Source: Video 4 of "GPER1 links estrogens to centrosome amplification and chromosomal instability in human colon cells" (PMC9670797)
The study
The authors treat human colon cancer cell lines and a normal colon epithelial line with low doses of estrogenic substances (17β-estradiol, bisphenol A, diethylstilbestrol) and examine centrosomes, cell division and chromosome number.

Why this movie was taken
It is one of a set of live recordings of single cells in mitosis under DMSO (control), one of the estrogenic substances, or nocodazole. This one is an HCT116 human colorectal cancer cell in 10 nM 17β-estradiol, from an asynchronously growing culture treated for about 40-45 h before filming. Histone H2B tagged with GFP (green) marks the chromosomes; spindle and centrosomes are not labelled. Single panel, 40x objective, images every 2 min for 8 h; this file is a 24-frame excerpt with no printed clock, so about 46 min if no frames were skipped (not stated). Scale bar 5 µm.

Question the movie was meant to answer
How do the chromosomes of a cell treated with 17β-estradiol behave as it goes through mitosis, and how long does it take?

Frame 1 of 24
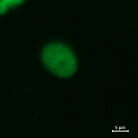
The cell is an HCT116 colon cancer cell still in interphase or, at most, very early prophase. Its H2B-GFP, built into nucleosomes, fills a smooth oval nucleus about 12 by 9 µm with nearly even signal. The sharp border suggests that the nuclear envelope is intact, and a darker patch inside is probably a nucleolus, where chromatin is sparse. No condensed threads are resolved. Because the movie was chosen to show mitosis, the cell is probably in late G2, but this frame alone cannot prove it. The much brighter chromatin at the field's edge belongs to a neighbour, perhaps with denser chromatin or more reporter.

Normally, CDK1-cyclin B drives condensin to compact the chromosomes and the envelope to break down. Two centrosomes then organise a bipolar spindle, kinetochores capture microtubules, and the spindle checkpoint holds back the APC/C until every chromosome is attached. Separase then cuts cohesin and the sisters part.

The experiment asks whether about two days in 10 nM 17β-estradiol disturbs this sequence. Extra centrosomes, for example, can cause transient multipolar spindles and merotelic attachments, and so lagging chromosomes. With spindle and centrosomes unlabelled, such faults must be inferred from chromosome alignment, segregation and timing.

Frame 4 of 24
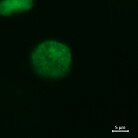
The cell now appears to be in prophase: its chromatin is condensing inside a nucleus that still seems closed. Over three frames (about 6 min if none were skipped), the smooth H2B-GFP signal becomes granular, first faintly and then clearly, with brighter clumps separated by darker gaps. Condensin, activated by rising CDK1-cyclin B, is probably drawing the chromatin into compact chromosomes and emptying the space between them. The nucleolar patch is harder to pick out, which fits nucleolar disassembly, but a focus shift could also hide it.

The nucleus also rounds from an oval to a disc about 11.5 µm across, roughly a fifth larger in projected area. Nuclear swelling before envelope breakdown is known in other cells, and loosening lamina or changing cytoskeletal tension could contribute, although rotation could also change the outline. The chromosomes keep to a round boundary, so envelope breakdown has probably not happened. This supports the earlier late G2 guess; nothing yet bears on spindle faults.

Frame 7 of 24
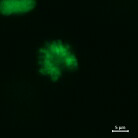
The cell has entered prometaphase: the nuclear envelope has probably broken down and a forming spindle is now arranging the chromosomes. In frame 5 the chromatin condenses into coarser clumps still held within a round boundary. One frame later that boundary is ragged and indented on one side, so breakdown, inferred because the envelope is unlabelled, probably falls between frames 5 and 6 (about 2 min if none were skipped).

By frame 7 the chromosomes form an open ring about 10-11 µm across, with arms pointing outward around a chromatin-poor centre. In HeLa cells, such a rosette forms when dynein draws kinetochores poleward along microtubules while chromokinesins such as Kid push chromosomes outward (PMC5832872). That is probably happening here, viewed roughly along the spindle axis.

The ring is not even: the chromosomes gather into about three dense lobes with a deep gap between two of them. The DMSO cell of this series also passes through a gapped ring, but with more evenly spread chromosomes. The lobes could mean an extra pole, though a tilted view or chromosomes out of focus would look the same, so this is not yet evidence of an estradiol effect.

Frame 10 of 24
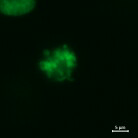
The cell is still in prometaphase, with its chromosomes being rearranged but not yet gathered into a metaphase plate. The chromatin first draws closer together and partly fills the centre, then appears as an almost complete ring in frame 9. By frame 10 it is lopsided, with two dense masses joined by a faint arc of thin arms. Microtubule capture, motor-driven sliding and turning of the spindle could all produce this. The ring's opening may be partly optical, because a neighbouring nucleus dims by about a quarter in the same interval, as a change of focus would cause.

The gap seen in frame 7 does not persist, which weakens the idea of a stable extra pole there, but the masses stay unevenly placed, so a transient multipolar spindle remains possible. A small chromatin body now lies nearly apart from the main mass, probably one or a few chromosomes not yet congressed.

Unattached kinetochores would keep the spindle checkpoint active, and no sister separation is visible. At roughly 8-10 min after inferred envelope breakdown, if no frames were skipped, this cell has no band yet, whereas the DMSO cell of this series has a rough one by about 4-6 min. Congression may therefore be slow, although one control and an end-on view do not establish a delay or an estradiol effect.

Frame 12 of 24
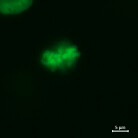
The cell is now in late prometaphase, gathering its chromosomes into a rough, still-thick plate. In frame 11 the open ring gives way to two dense masses joined by a chromatin bridge. By frame 12 these merge into one oblique band about 11-12 µm long and 6 µm across. Kinetochore microtubules, with motors such as CENP-E, probably draw chromosomes toward the spindle equator. The spindle may also be turning, so that a ring once seen nearly end-on is now viewed more from the side.

The two masses draw together rather than apart, so this is not anaphase. Diffuse chromatin flanks the band, either uncongressed chromosomes or a tilted plate partly out of focus. The small separate body is no longer resolved; it has probably joined the mass, though it could be out of focus.

The notch and slight bend fit an immature plate, but an extra pole that is now coalescing with another would also produce two masses merging into one band. In colorectal cancer lines, multipolar prometaphase spindles usually become bipolar before anaphase (PMC2719800). At roughly 12-14 min after inferred envelope breakdown, if no frames were skipped, congression is later than in the DMSO cell, which has a rough band by about 4-6 min. That is suggestive only, because the view differs.

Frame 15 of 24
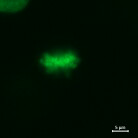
The cell has built a nearly complete metaphase plate, most simply explained by a bipolar spindle seen from the side. By frame 13 the notch and bend are gone, and the chromosomes form a straight band, now about 12 µm long and 4-5 µm thick. The band turns by only about 10° after frame 12, probably as cortical dynein pulls on astral microtubules, although drift of the whole cell could contribute.

A straight plate argues against a persistent multipolar spindle, which usually bends or branches it. Extra centrosomes clustered at two poles would still be hidden, as would merotelic attachments, which the checkpoint detects poorly.

Faint chromatin flanks both faces of the band in frame 13 and still projects from one face in frame 15. It could be chromosome arms, chromosomes oscillating or not fully aligned, or part of the plate out of focus; the plate of the DMSO cell also bears projecting arms. The sisters have not separated, so the checkpoint may still be active. The straight plate forms about 14-16 min after inferred envelope breakdown, if no frames were skipped, later than in the DMSO cell (about 6-8 min). This points to slower congression here, but from a single pair of cells.

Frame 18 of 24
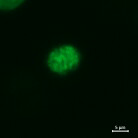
The cell has probably just entered anaphase, its sister chromosomes beginning to part but seen obliquely, so that the two sets still overlap. Through frames 16 and 17 the plate stays a compact band, rocking back by about 12°, and the faint projecting chromatin is no longer seen, which fits completed congression. By frame 18 the chromatin has widened along the spindle axis from about 4 to 6 µm, while the plate's long axis shortens slightly and keeps its direction to within about 10°. Two sister plates with centres some 3-4 µm apart would give this broad, granular figure, with the same chromatin spread over a larger area.

If so, APC/C has released separase to cut cohesin. The DMSO cell of this series rounds up in the same way as its sisters separate. A plate tipped face-on remains possible, but the spindle would have to swing through most of a right angle in about 2 min; decondensation that fast is unlikely.

Frame 18 falls about 24-26 min after inferred envelope breakdown, if no frames were skipped. HCT116 cells elsewhere take 23 ± 6 min from rounding to anaphase (PMC2719800), so there is no clear delay overall. The overlap hides any lagging chromosome.

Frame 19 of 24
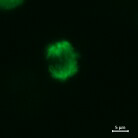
The chromosomes have opened from a filled disc into a C: the cell is in early anaphase, with two sister sets parting and still seen somewhat obliquely. Two denser masses, their centres about 8 µm apart, flank a chromatin-poor gap, and fainter chromatin joins them along one side. Shortening kinetochore fibres and the elongating spindle are probably pulling the sisters apart. From an estimated 3-4 µm in frame 18, the sets have gained about 4 µm in one 2 min interval, a pace comparable with the DMSO cell, whose sets reach nearly 6 µm within one interval of its last intact plate.

The parting runs roughly across the former plate, as expected for bipolar segregation. The joining chromatin could be lagging or bridged chromosomes, but it is broad, and the DMSO cell shows joined, ring-like sets at the same stage, so trailing arms or the rims of tilted sets explain it better. A small bulge on its outer side is less easily placed and could be a chromosome lagging at the spindle's edge. A metaphase plate tilted into a hollow ring is now unlikely, because the masses lie wider apart than that plate was thick. At about 26-28 min after inferred envelope breakdown, if no frames were skipped, overall progress shows no clear delay.

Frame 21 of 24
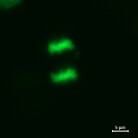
The cell is in anaphase, and its sister chromosomes have parted into two sets. This settles the doubt at frame 19: two parallel plates, each about 7-8 µm long, now face each other, as expected for bipolar segregation. Their centres move from about 8 to 9 µm apart between frames 20 and 21, probably through spindle elongation and any remaining kinetochore-fibre shortening. Most of the parting had therefore already happened. The broad joining chromatin clears by frame 20, so it was probably overlapping or trailing arms, and the curved sets then straighten as their ends catch up.

One small body, about 1 µm across, lies beside the gap near one set in frame 20, with a faint strand reaching toward it. It dims but stays there in frame 21. It is probably a lagging chromosome or fragment, perhaps from a merotelic attachment, now partly out of focus. Such an error can follow clustering of extra centrosomes, but also occurs spontaneously, so one cell cannot assign it to estradiol. At roughly 30-32 min after inferred envelope breakdown, if no frames were skipped, progress shows no clear delay.

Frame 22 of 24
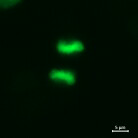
The cell is now in late anaphase, and each sister set is bending around its spindle pole. Both plates, still about 7-8 µm long, have become concave on their outer face, one with both ends turned poleward and the other mainly at one end. Kinetochore fibres converging on a single focus per side would pull chromosomes into this shape, so it supports bipolar segregation, though extra centrosomes clustered at a pole would look the same.

The sets are hardly further apart, about 9 µm between centres, so the fast phase is over. The axis joining them turns by about 20°, probably as dynein pulls on astral microtubules or the cell rolls.

The chromatin outlines are smoother, probably from compaction, without clear decondensation. The small body is no longer seen: it may have joined a set or left focus, so a micronucleus is not excluded. No bridge spans the gap. At roughly 32-34 min after inferred envelope breakdown, if no frames were skipped, exit shows no clear delay.

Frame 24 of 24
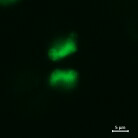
The cell is passing from late anaphase toward telophase, and its division axis is swinging back. The line joining the two sister sets turns by about 15° since frame 22, and both sets turn the same way, by about 17° and 22°. This fits mostly a roll of the whole dividing cell, or astral pulling on its spindle, with only a small extra tilt of one set; without a membrane marker, cytokinesis cannot be seen. The centres come slightly closer, from about 9 to 8 µm, more likely because the division axis tilts in depth than because the spindle shortens.

Both sets grow dimmer, broader and softer-edged toward their poles, while their combined signal stays nearly the same. The chromatin is therefore spreading out rather than bleaching. Decondensation may be starting, though tilt or defocus could also spread it, and no round nucleus has formed. A faint tip on one set points poleward, so it is not trailing in the midzone. It may be part of the curved set or the small body rejoining, since it lies at the same end of that set.

No bridge or lagging body is resolved in the gap, but the movie ends too early to exclude a micronucleus. Anaphase began roughly 22-26 min after inferred envelope breakdown, if no frames were skipped, within the range known for HCT116 cells (PMC2719800). This cell divides in a bipolar way without clear overall delay; a minor error remains possible, and any estradiol effect needs comparison with many controls.

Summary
This HCT116 cell condenses its chromosomes, gathers them at the equator of an unlabelled spindle and parts the sisters into two sets, all read from H2B-GFP. Times assume 2 min per frame with none skipped. The nucleus is smooth at 0 min and granular by about 6 min, probably as CDK1-activated condensin compacts chromatin. The ragged outline at 8-10 min suggests envelope breakdown. The chromosomes then form an uneven, lobed ring (12-16 min), become lopsided (18 min) and merge into a thick band (22 min) that is straight by 24 min, as microtubules and motors congress them. At 34 min the plate widens along the spindle axis, probably as separase cuts cohesin, and by 36 min the sisters lie about 8 µm apart. By 40 min two parallel sets lie about 9 µm apart. At 46 min both are broader and softer-edged, but no round daughter nuclei have formed and cytokinesis cannot be judged.

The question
The movie answers partly. After 17β-estradiol, this cell aligns its chromosomes (frames 12-17) and divides them into two sets (frames 18-24), reaching anaphase roughly 22-26 min after inferred envelope breakdown (frames 5-6). HCT116 cells elsewhere take 23 ± 6 min from rounding to anaphase (PMC2719800), so overall timing is ordinary. The DMSO cell of this series is somewhat faster, about 16-20 min, and the difference lies in congression: a straight plate takes about 14-16 min here but 6-8 min there. Frames 7-11 are also more lobed than in that control, which fits a transient multipolar spindle that later became bipolar, although a tilted normal prometaphase could look similar. A small body beside one set in frames 20-21 is probably lagging chromatin. Missing centrosome labels hide clustered extra poles, and the movie ends before mitotic exit is complete. One cell against one control cannot show an estradiol effect.

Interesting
1. The small body in the anaphase gap lies within about 1 µm of a bulge on the chromatin that still joins the sets in frame 19, so it probably fell behind as they parted. A merotelic attachment is likely, though a fragment or trailing arm is possible. Confidence is moderate that it is real and low about its cause. Centromere and centrosome labels, z-stacks and longer filming for micronuclei would test this.

2. The lobed, slow prometaphase (frames 7-12) may reflect extra poles that coalesce, a known route to merotelic attachments in colorectal cancer lines (PMC2719800), and so could be linked to the small body. The lobes are weaker than in the bisphenol A and diethylstilbestrol cells of this series described as transiently multipolar. Confidence is moderate that congression is slow and low for extra poles. Labelled centrosomes in 3D, and many DMSO and estradiol cells, would test it.

3. The neighbour's bright, indented chromatin in frame 1 becomes a dimmer, smooth, rounded nucleus by frame 10. It may be a daughter rebuilding its nucleus after mitosis, but much of the dimming comes in one step (frames 8-9) that the main cell shares, so focus contributes, and only part of it is in view. Confidence is low; a wider field with a nuclear-envelope marker would test it.

